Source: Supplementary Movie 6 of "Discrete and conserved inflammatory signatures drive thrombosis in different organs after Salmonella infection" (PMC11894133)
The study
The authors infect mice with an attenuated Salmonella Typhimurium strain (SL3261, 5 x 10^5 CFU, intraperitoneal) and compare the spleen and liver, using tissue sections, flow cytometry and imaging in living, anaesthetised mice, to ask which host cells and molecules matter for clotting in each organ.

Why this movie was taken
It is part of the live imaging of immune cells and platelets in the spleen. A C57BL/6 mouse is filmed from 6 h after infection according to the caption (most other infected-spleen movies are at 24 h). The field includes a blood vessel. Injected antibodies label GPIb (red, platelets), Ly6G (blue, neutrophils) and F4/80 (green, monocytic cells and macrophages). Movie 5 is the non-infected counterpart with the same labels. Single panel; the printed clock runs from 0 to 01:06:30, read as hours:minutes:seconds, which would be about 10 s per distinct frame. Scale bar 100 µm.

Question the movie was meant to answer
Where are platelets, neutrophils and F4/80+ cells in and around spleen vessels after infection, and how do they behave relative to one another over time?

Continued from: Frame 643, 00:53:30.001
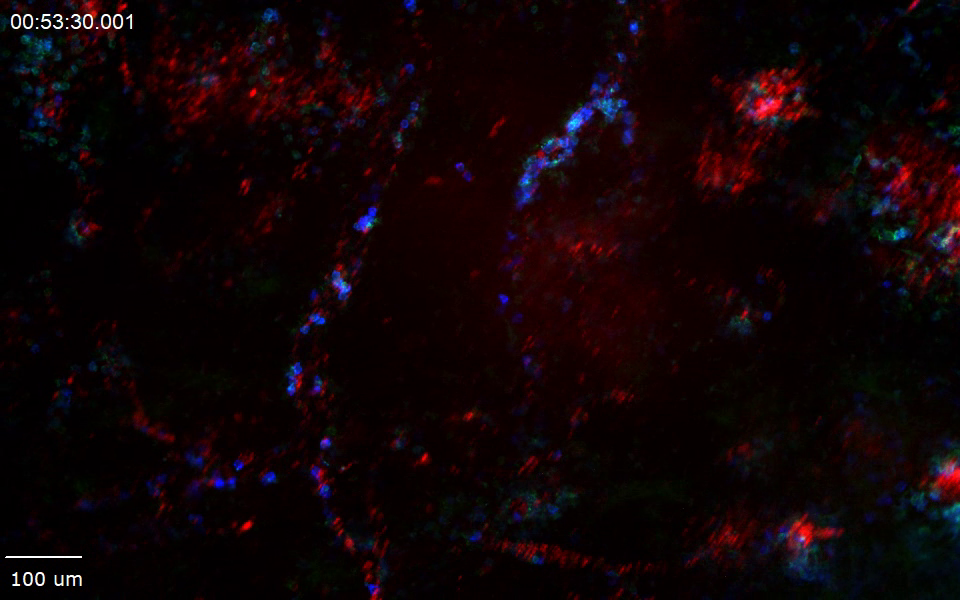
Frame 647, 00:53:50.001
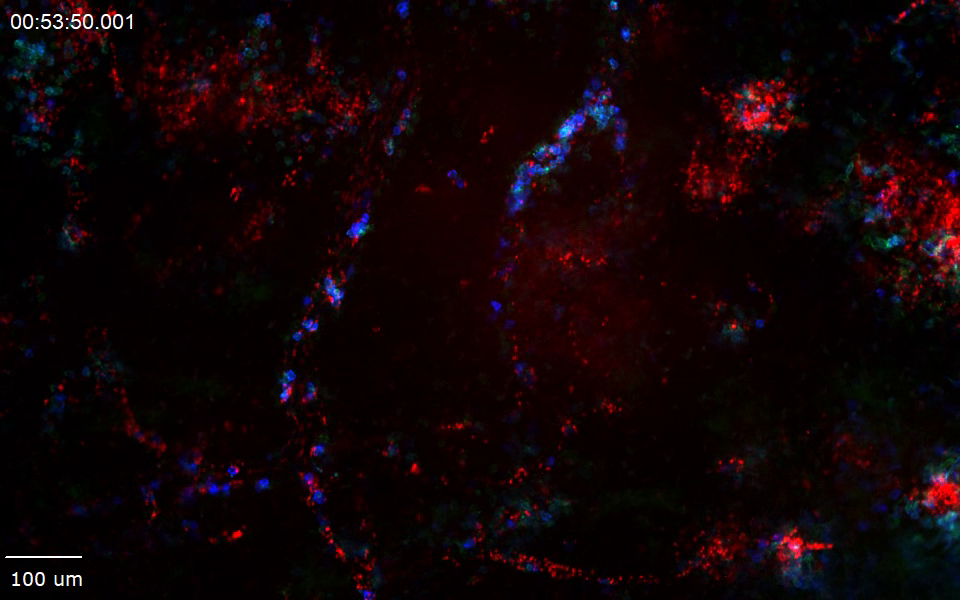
The spleen swings back, and its platelets return to the arrangement they had before the jolt, so the streaking at 53:30 was tissue motion, as I suspected. The vessels, aggregates and extravascular platelets shift together by roughly 12 to 17 µm over 20 seconds, along the same axis as those streaks but in the reverse direction. Such a back-and-forth swing fits breathing or gut movement better than slow drift. By 53:40 most platelets are punctate again, and by 53:50 the dense masses show separate spots within largely unchanged outlines. The movement therefore neither dispersed these platelet groups nor visibly caused new accumulation.

Vessel-bound neutrophils keep their order and spacing, and the longer Ly6G/F4/80 aggregate stays intact. GPIb spots lie beside several neutrophils again, so platelet contact can be read once more, although overlap still does not prove binding.

Near the small F4/80+ group, GPIb+ spots keep the same arc ending at the neutrophil. Over these seconds they look retained or slow-moving, supporting a small curved vessel in which at least some platelets are not in free flow.

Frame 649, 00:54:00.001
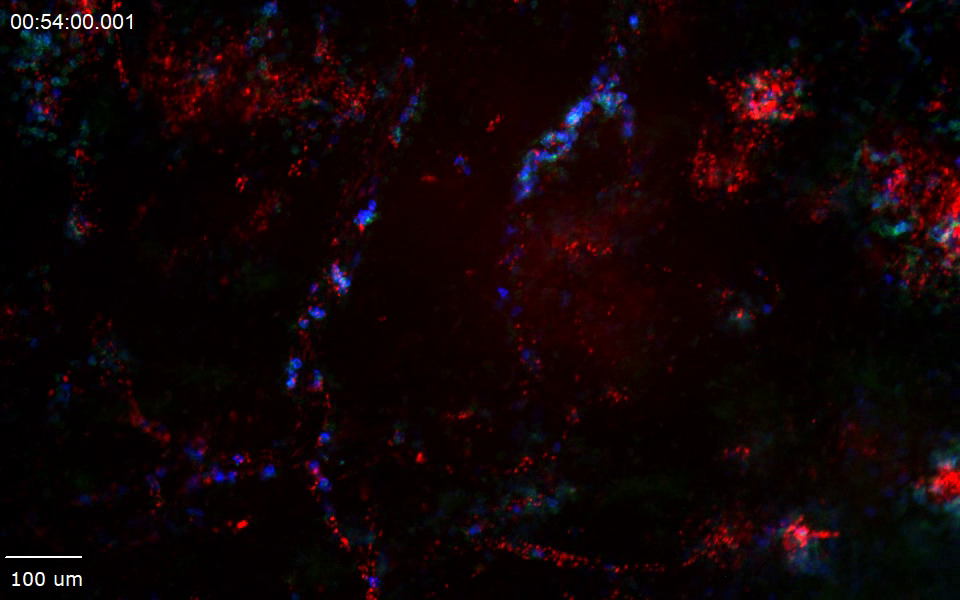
The spleen is still swinging, while its immune cells and platelets hold their arrangement. Vessels, aggregates and extravascular platelet masses shift together by roughly 15 to 20 µm in 10 seconds, now opposite to the return at 53:50. Breathing, gut movement or relaxation of the organ is the likely cause.

Neutrophils along the long vessel keep their order and spacing, and the longer Ly6G/F4/80 aggregate keeps its extent, so both travel with the tissue. Beside the small F4/80+ group, GPIb+ spots keep their arc and the neutrophil stays near its end, again favouring retained or slow-moving platelets over free flow.

GPIb overlap looks reduced on some vessel neutrophils, but Ly6G+ cells seem to have shifted a few micrometres farther than the platelets, probably because the labels were recorded at slightly different moments. This is therefore not evidence of platelet detachment, and no clot growth is visible.

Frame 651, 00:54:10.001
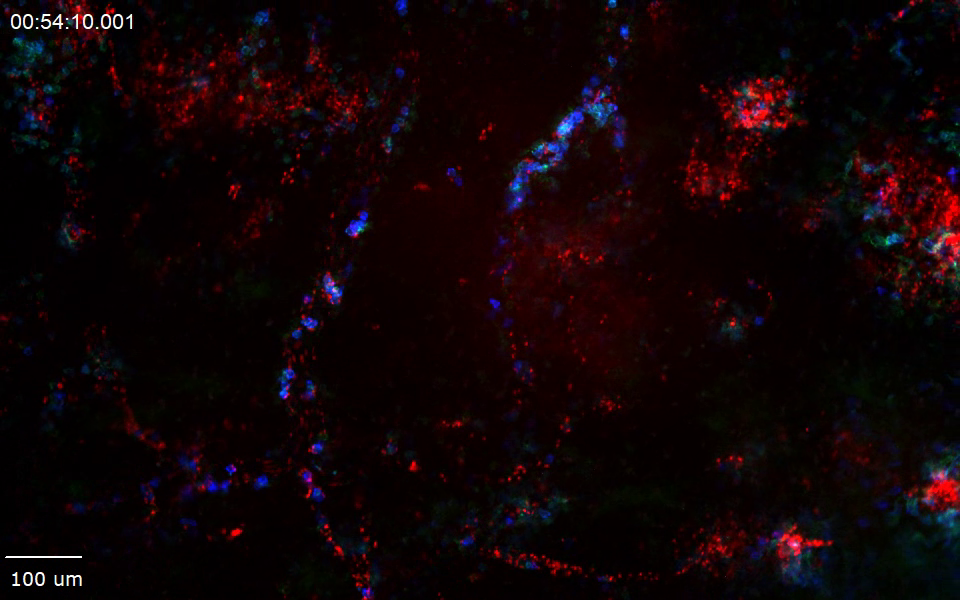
The spleen swings back again, and its neutrophils and platelets travel with it without visibly regrouping. Vessels, aggregates and extravascular platelet masses shift together by roughly 15 µm in 10 seconds, returning to within about 5 µm of where they lay at 53:50, so this is to-and-fro movement rather than steady drift. Neutrophils along the long vessel keep their order and spacing, and the longer Ly6G/F4/80 aggregate stays intact, so the cells hold their places relative to the moving tissue.

GPIb spots again overlap Ly6G+ cells in the cluster midway along the long vessel and show more clearly within the longer aggregate. Return of this overlap within one frame supports my view that its loss at 54:00 was a motion offset between labels or a focal change, not platelet detachment, and it argues equally against new recruitment now.

Beside the small F4/80+ group, GPIb+ spots keep their arc ending at the neutrophil, and the platelet-rich mass lower down keeps its short side projection of GPIb. Both are probably retained platelets, and neither grows visibly.

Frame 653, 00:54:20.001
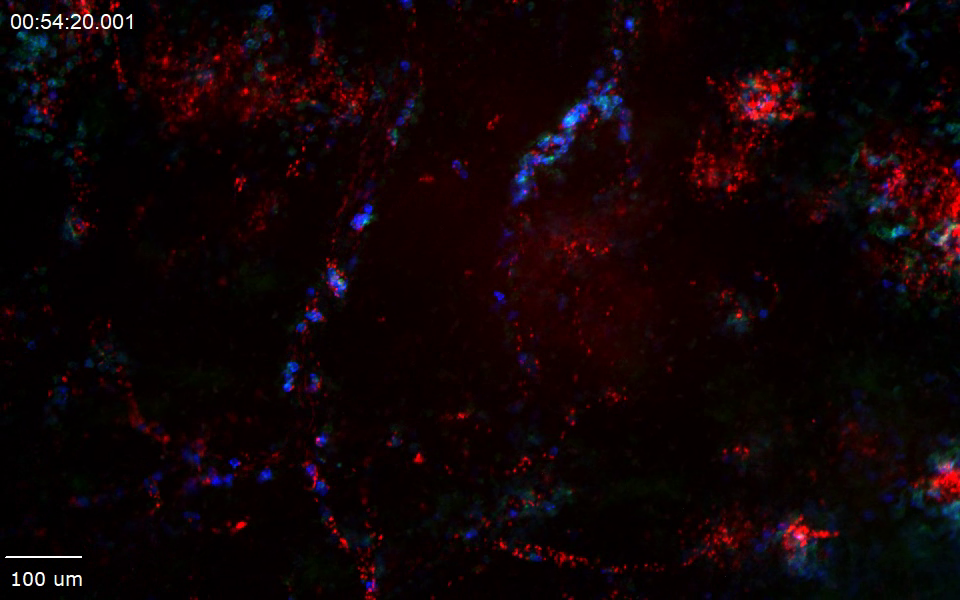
Platelets are probably still flowing through the long vessel past its attached neutrophils. In its upper stretch, faint GPIb+ streaks now run lengthwise between the leukocyte groups, and several separate spots seen lower in the vessel 10 seconds earlier are gone or drawn out, while most platelets outside stay punctate. The spleen is drifting roughly along the same axis as this stretch, by about 13 µm, but tissue motion should have blurred the outside platelets too. A small focal change into the lumen remains possible, and flow direction is still unreadable.

The Ly6G+ cells keep their order and spacing, so they remain adherent in a vessel that is probably open. The longer Ly6G/F4/80 aggregate also stays intact.

Beside the small F4/80+ group, the GPIb+ arc persists but dims near the neutrophil, too slight a change to call platelet loss. The platelet-rich mass lower down keeps its short projection, with no visible clot growth.

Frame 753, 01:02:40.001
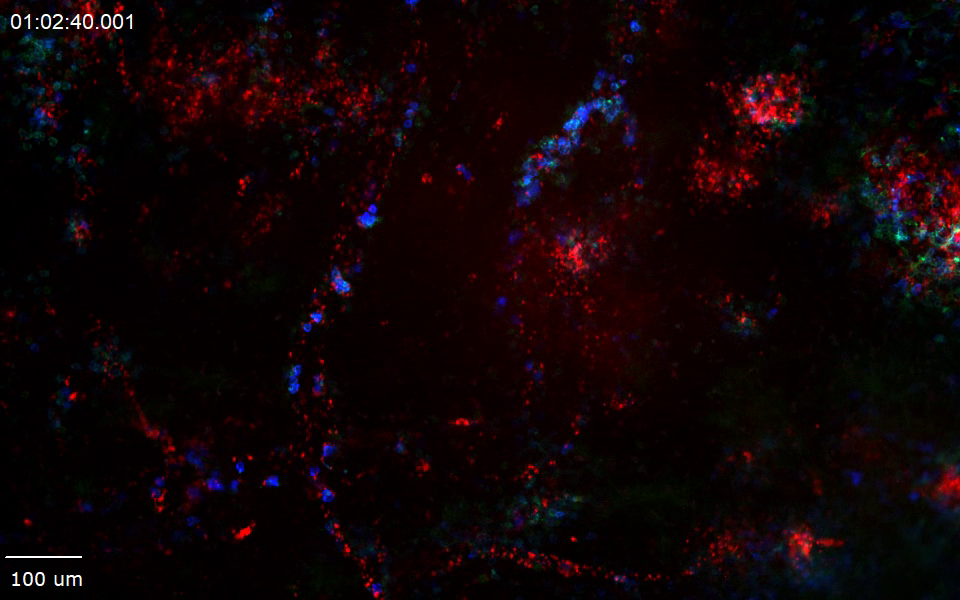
Platelets show as one dense patch just below the longer aggregate, but much of it was probably already there. A hazy GPIb patch with faint F4/80 signal has lain at this place since the start, brightening slowly; its sharp GPIb area then doubles between about 54 and 56 minutes, straight after the spleen's movements left it displaced by about 10 µm. It strengthens to 62:40, with F4/80-like signal among the platelets. Meanwhile the fine F4/80+ network sharpens at one side of the field and the platelet mass below it fades. A lasting focal change therefore probably uncovered platelets held beside macrophages, perhaps with some real gain.

Neutrophil arrest now exceeds 62 minutes, and the Ly6G+ cells of the long vessel keep their order with little platelet cover, about a tenth of their area. The cluster midway along it loses part of its remaining GPIb overlap by about 57 minutes. This again suggests that neutrophil adhesion does not require constant platelet contact. In the lumen, platelets are now many separate round spots. Some near one wall persist over a minute, while those in mid-lumen change with every frame, so blood still moves, probably more slowly than before. The longer aggregate neither grows nor breaks up.

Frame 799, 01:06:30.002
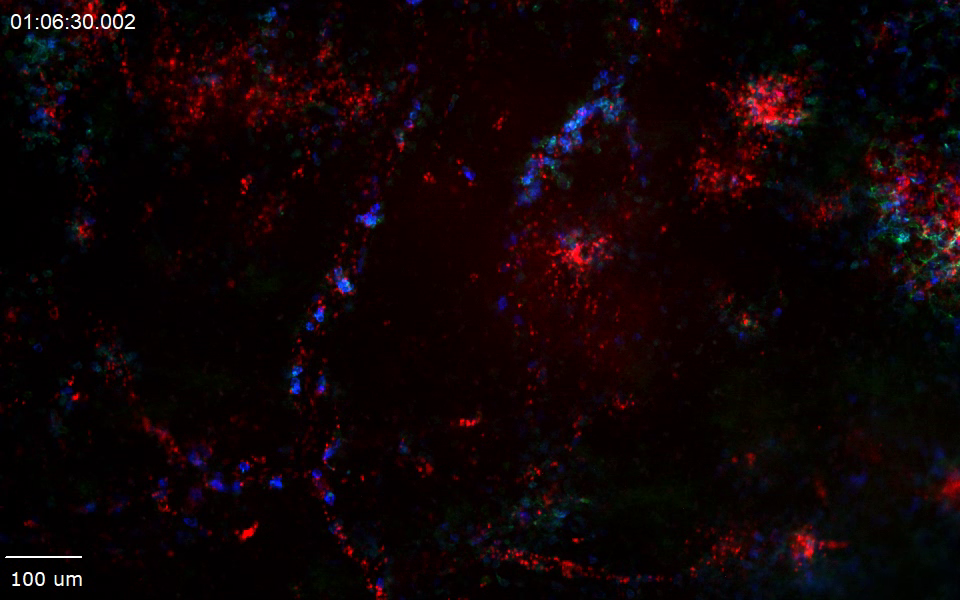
Platelets stay gathered in the patch below the longer aggregate, now about 11 minutes after it sharpened, so this group lasts longer than the earlier fleeting GPIb+ foci. Its core stays bright while more GPIb+ spots appear around it, so its GPIb area still creeps up. Platelets are probably held there and rearranging, perhaps exchanging with neighbours, though focus may contribute. The dense platelet patch beside the aggregates' vessel also persists at its largest extent.

Neutrophil arrest on the vessel wall now exceeds 66 minutes. GPIb spots touch the cluster midway along the long vessel and Ly6G+/F4/80+ cells higher up, but their cover of the attached cells stays near a tenth, so platelet contact has not clearly been restored. Platelets still cross the lumen as round spots that change with each frame. At 64:40 a Ly6G+ cell shows in the lower lumen for one frame, probably passing, and near there one attached Ly6G+ cell ends stretched along the vessel, probably crawling or pulled by flow while tethered.

The Ly6G/F4/80 aggregate keeps its extent to the end. Over the movie, leukocyte adhesion is stable while platelet cover on these cells declines, and GPIb signal builds up outside the vessels instead. Without a fibrin label, clotting itself remains untested here.

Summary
The infected spleen holds neutrophils on the wall of an open vessel while platelets stream past them and gradually leave them. From 0 min, Ly6G+ cells, many with GPIb signal, line the long vessel, and the neighbouring tract holds packed Ly6G/F4/80 aggregates. Groups in both places persist to 66 min, so they are probably adherent. Lengthwise GPIb lines fill the long vessel from the first frame and change every 10 seconds, which fits flowing platelets; from about 46 min they shorten into dashes and round spots, probably because flow slows. Adhesion still allows movement: two Ly6G+ cells, at about 4 to 7 min and, more slowly, by 31 min, moved from the same side to join the same neutrophil at roughly 5 to 7 µm per minute, probably by crawling. The share of attached Ly6G area covered by GPIb fell from nearly 60% to about 10%, without clear recovery. Outside the vessels, platelet masses gained GPIb signal: one grew about sixfold in area, and a broad field beside the upper vessel expanded between about 26 and 46 min. A hazy patch below the longer aggregate became dense at about 55 min, just after the spleen moved. The vessel aggregates kept their extent but lost GPIb from about 30 min. Drift, focus changes and antibody labelling limit every claim of platelet gain or loss.

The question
The movie answers the question partly. Location is fairly clear: Ly6G+ cells lie singly and in groups along vessels, F4/80 signal coincides with Ly6G in the large aggregates, and platelets lie both beside these cells and in dense masses outside the long vessel, some near F4/80+ signal (0, 20:20 and 52:20). Relative behaviour is also readable: neutrophil groups largely keep their places while platelets flow by and their contact declines (7:00, 52:20 and 66:30), and all move to and fro with the tissue around 54:00. Whether platelets bind neutrophils or F4/80+ cells is unresolved, because overlap is not binding. Clotting is untested without fibrin. The non-infected Movie 5 shows many scattered Ly6G+ cells and its GPIb signal also rises over the hour, so platelet gain alone cannot be credited to infection; its field has no comparable leukocyte-lined vessel, so the vessel findings lack a matched control.

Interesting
First, neutrophils stay attached as GPIb cover falls, although GPIb signal rises elsewhere, so label loss alone is an unlikely cause. Their adhesion may not need continuous platelet support. Confidence is moderate that contact declines, low that adhesion is independent. Platelet depletion or integrin blockade during imaging would test this.

Second, the change from long platelet lines to round spots from about 46 min suggests slowing flow past the adherent cells. Falling blood pressure under anaesthesia, narrowing upstream or a focal shift toward the wall could each produce it. Confidence in the change is high, in slowing moderate, in any cause low. A plasma tracer with fast line scans would measure velocity.

Third, the vessel aggregates lose F4/80 relative to Ly6G, and extravascular GPIb rises. Bright F4/80 signal also fades strongly, and GPIb rises, in non-infected Movie 5, so bleaching, internalisation or continued antibody labelling may explain much of both. A bright F4/80+ network at 66:30 shows that fading is not uniform. Confidence in the trends is moderate, in any cell departure or recruitment low. Genetic reporters in depth-corrected volumes would separate these.

